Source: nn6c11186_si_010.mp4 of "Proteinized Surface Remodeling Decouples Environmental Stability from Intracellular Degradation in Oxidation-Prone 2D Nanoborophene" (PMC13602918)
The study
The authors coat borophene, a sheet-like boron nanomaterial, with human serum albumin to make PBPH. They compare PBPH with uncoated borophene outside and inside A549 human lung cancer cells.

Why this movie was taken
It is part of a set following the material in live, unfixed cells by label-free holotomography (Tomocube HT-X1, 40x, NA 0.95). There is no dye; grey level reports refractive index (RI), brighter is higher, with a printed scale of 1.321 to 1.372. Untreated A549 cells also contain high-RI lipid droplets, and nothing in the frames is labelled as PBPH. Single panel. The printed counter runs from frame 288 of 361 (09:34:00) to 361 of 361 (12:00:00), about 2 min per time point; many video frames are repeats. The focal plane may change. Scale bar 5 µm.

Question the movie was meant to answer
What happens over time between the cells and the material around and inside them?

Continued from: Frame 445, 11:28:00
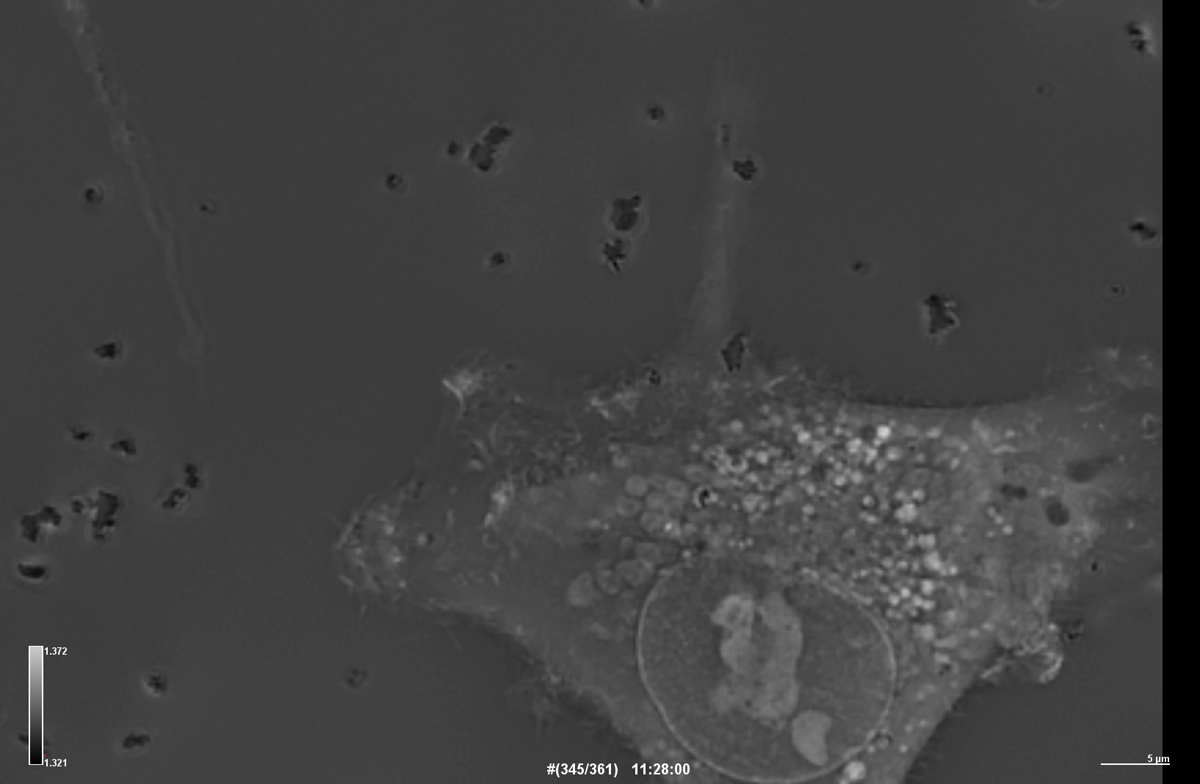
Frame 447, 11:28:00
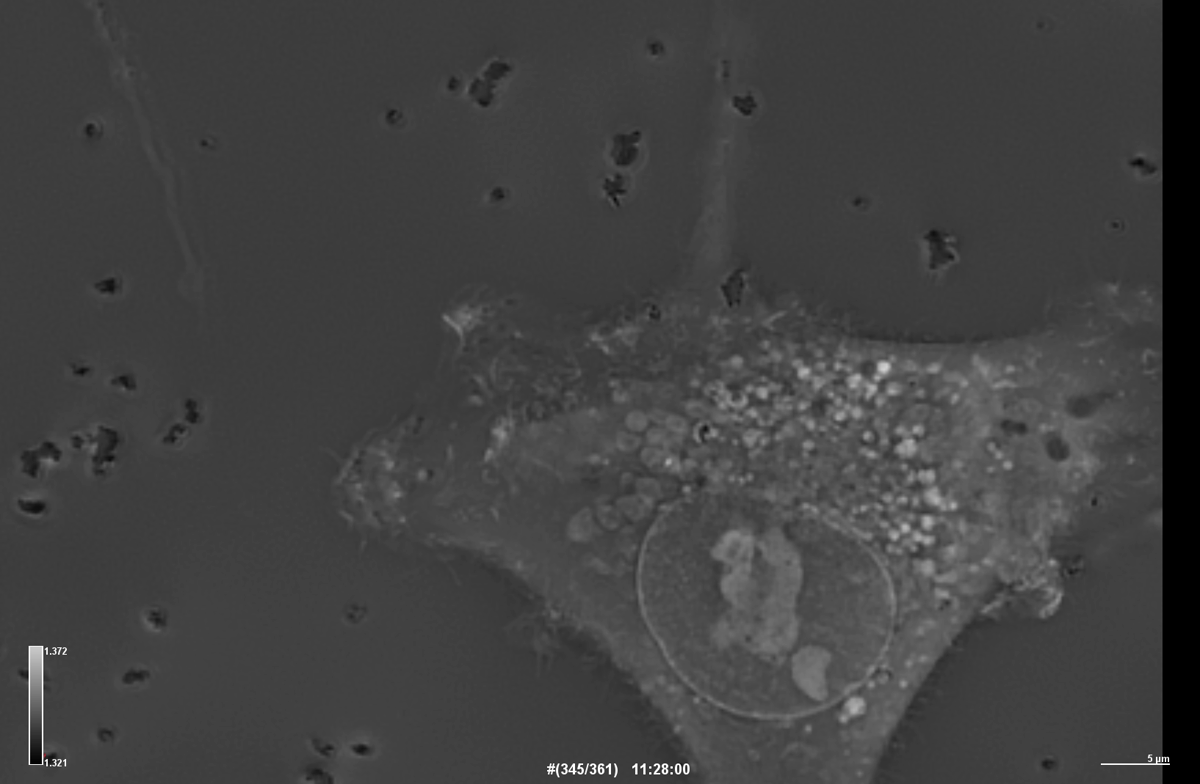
The cell has no time to act here: the clock stays at 11:28 and the view only slides across the same recorded moment. The aggregates, vacuole-like bodies and marginal fibres keep their relative positions, so this interval says nothing new about uptake, ruffling or transport.

The slide does reveal the far side of the nucleus. The envelope closes into a smooth, unbroken oval around large, dense nucleoli, so the cell shows no obvious nuclear fragmentation or collapse at this late time, although intact shape alone cannot exclude subtler stress. Beyond the nucleus the cell narrows into a broad extension with short, fine fibres along its flank, probably filopodia or retraction fibres. This side holds only scattered granules and one bright cluster, probably lipid droplets, against the envelope. That supports a polarised cytoplasm, with most storage and endosomal bodies on the opposite side. The newly visible aggregates lie clear of this flank, without visible contact.

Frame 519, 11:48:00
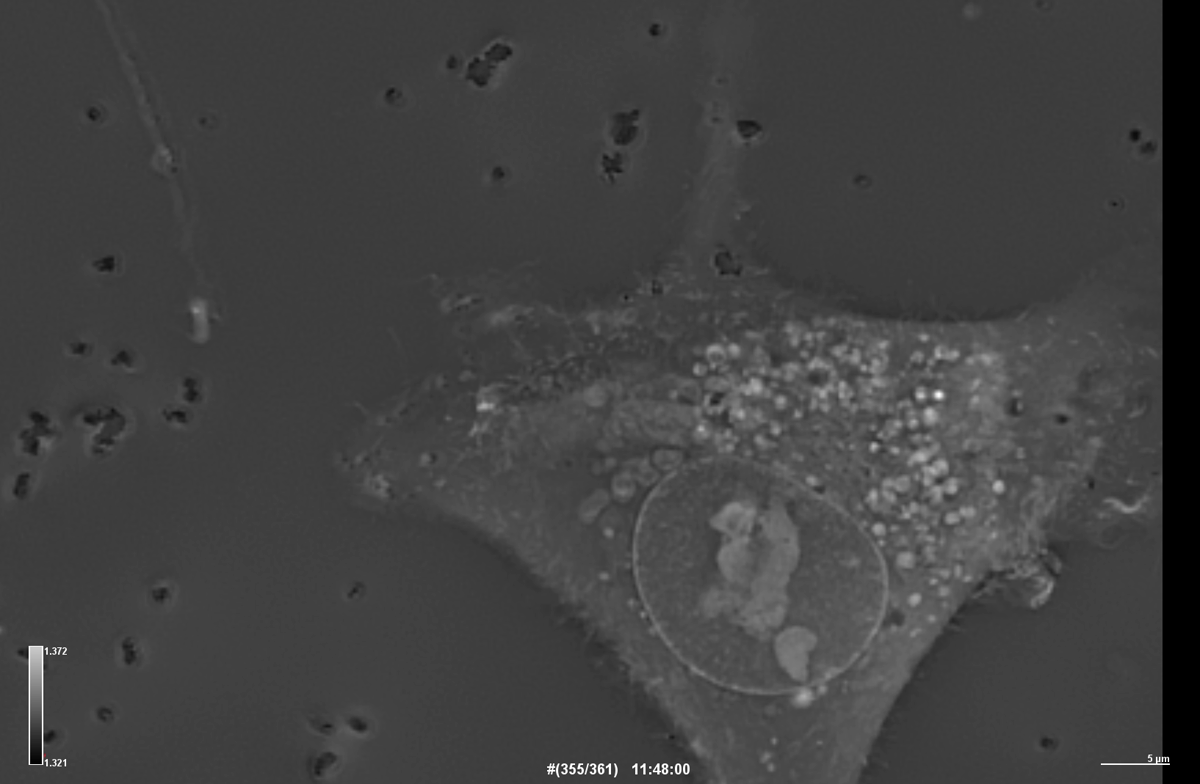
The large cell runs another burst and collapse at its margin while the focal plane stays the same. The upper lobe flattens into a dense fibrous band by 11:36, subsides by 11:38 and ends as faint fibres, while the lower tip goes from spiky to rounded, then shrinks to a tapered point. This fits repeated local actin assembly without net advance. The neighbour's process also becomes active: its tip spreads a thin, rounded fan at 11:40, gathers into a dense sideways projection by 11:42 and is a compact knob at 11:48.

The upper clump beside the process reverses, moving about 3 µm toward the cell body by 11:38, then stalling; the lower barely shifts. Loose tethering still fits best. The aggregate off the concave edge drifts about 9 µm sideways by 11:30 and is gone by 11:34, supporting suspension.

A rounded lamellar vacuole grows to about 2.1 µm across by 11:40, then abruptly shrinks to about 1 µm between 11:44 and 11:46. It may have emptied, divided or moved out of this plane. Small low-index bodies become distinct against the nuclear envelope from about 11:38–11:42. They might be endosomes or vacuoles carrying material, but none was traced from the surface.

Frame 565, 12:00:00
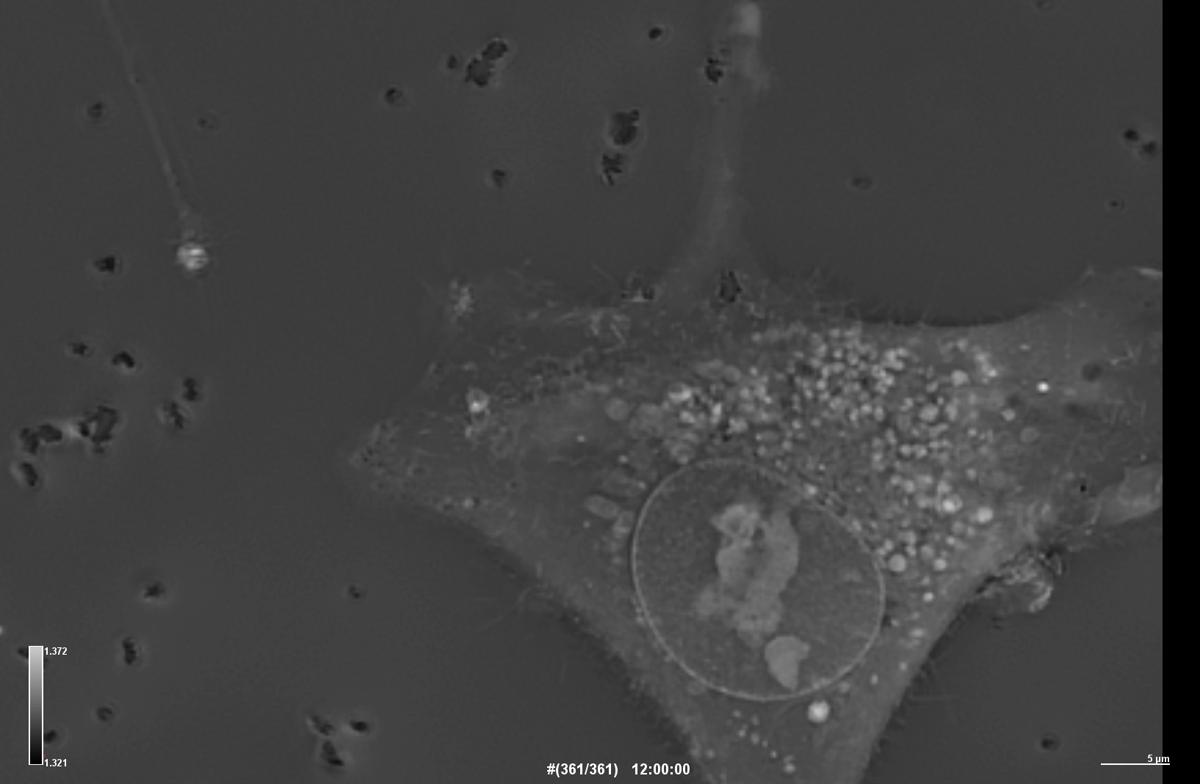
The neighbour shortens its thin process: its tip draws back about 4–5 µm toward its own cell body, mostly after 11:52, as swellings gather near the end and the tip rounds into a dense knob. Released adhesion and cytoskeletal contraction would probably do this. It occurs through several focus changes, so it is a real retraction.

The large cell's two lobes look bright only when the view drops toward the substrate; twice, at 11:50 and 11:54, they change with the clock held, so depth and not activity explains those swings. Matched lower planes still show the upper lobe changing from knot to spikes to a band between 11:52 and 11:58, so remodelling is real. An elongated low-index body nearly 4 µm long, absent from the low plane at 11:54, lies in the lamella at 11:58.

One very dense granule, if the same body throughout, travels about 8 µm into the lamella, mostly after 11:56, suggesting motor-driven transport.

By 12:00 the upper clump, if the same one, lies about 5 µm farther out across the process, having moved mostly by 11:54, below a newly visible dense swelling, while the lower moves nearly 2 µm cellward. The movie ends with persistent contact and an intact nucleus, but no uptake event traced.

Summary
A549 cells explore with actin-rich margins, keep storage and endosomal bodies near the nucleus, and can capture nearby material. From 09:34 the large cell reshaped two marginal lobes within minutes, probably by actin assembly and collapse. The view jumped between about three depths, sometimes with the clock held, which explains several sudden fadings, but the lobes also rose and fell within single planes (10:44–11:02, 11:10–11:50). Jagged, low-index aggregates, probably the added material, touched the cell throughout. At 09:42 the upper lobe ran over one of them, which was not seen again. Relative to settled clumps, the lower clump on the tapering process crept about 6 µm to the cell margin by 12:00. The upper one wandered back and forth and ended about 5 µm farther out. Granules reshuffled, and smooth low-index bodies in the lamella shrank, separated and grew. The neighbour kept a long process until about 11:52, then drew it back into a dense knob. At 12:00 the nucleus was smooth with large nucleoli, so the cell showed no gross injury, though subtler stress cannot be excluded.

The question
The movie answers this partly. Outside the cell, aggregates made prolonged contact: at the process base (09:34 to 12:00, with a second, smaller clump from 10:06) and at the folded margin (10:52, 11:28, 12:00). Attachment was loose, since the upper clump reversed direction, and suspended aggregates came close and left (10:16–10:18, 11:24–11:32). The best candidate for capture is the clump overrun at 09:42: when the lobe drew back by 10:06, nothing remained in any plane shown. It could have been taken in or carried off unseen. Inside the cell, a dark, speckled body beside the nucleus was seen at several depths between 10:06 and 10:44, so it was probably intracellular, but it could be a loaded endosome or a vacuole and was not traced from the surface. The movie shows no completed engulfment, degradation or release, and without labels or an untreated control it cannot identify PBPH.

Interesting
1. Two clumps on one process separated from about 4 to 16 µm. The lower may couple to rearward actin flow while the upper hangs from a flexible tether. The separation is fairly certain, if the upper clump stayed the same one; the mechanism is a guess. Labelled actin and membrane, labelled PBPH and actin inhibition would test it.

2. A smooth body with an index like the medium shrank from at least 4 µm long to a round 1.9 µm between 09:34 and 10:06 in one plane. Later ones separated (10:46–10:52), or grew to about 2.1 µm and then abruptly shrank (11:34–11:46). These changes suit macropinosomes, which shrink as ions and water leave in macrophages (PMC9203271), but gaps opening and closing in the sheet could look alike. The size changes are fairly certain, the identity is not. Fluid-phase dextran with a membrane dye and full z-stacks would separate them.

3. Round to elongated bodies of moderate index cluster beside the nucleus (10:52, 11:28), apart from the brightest granules. They may be swollen lysosomes, lamellar bodies, given A549's alveolar type II character, or swollen mitochondria. The two classes are fairly clear, their identity is not. LysoTracker, a mitochondrial dye, a neutral-lipid dye and untreated cells would test this.

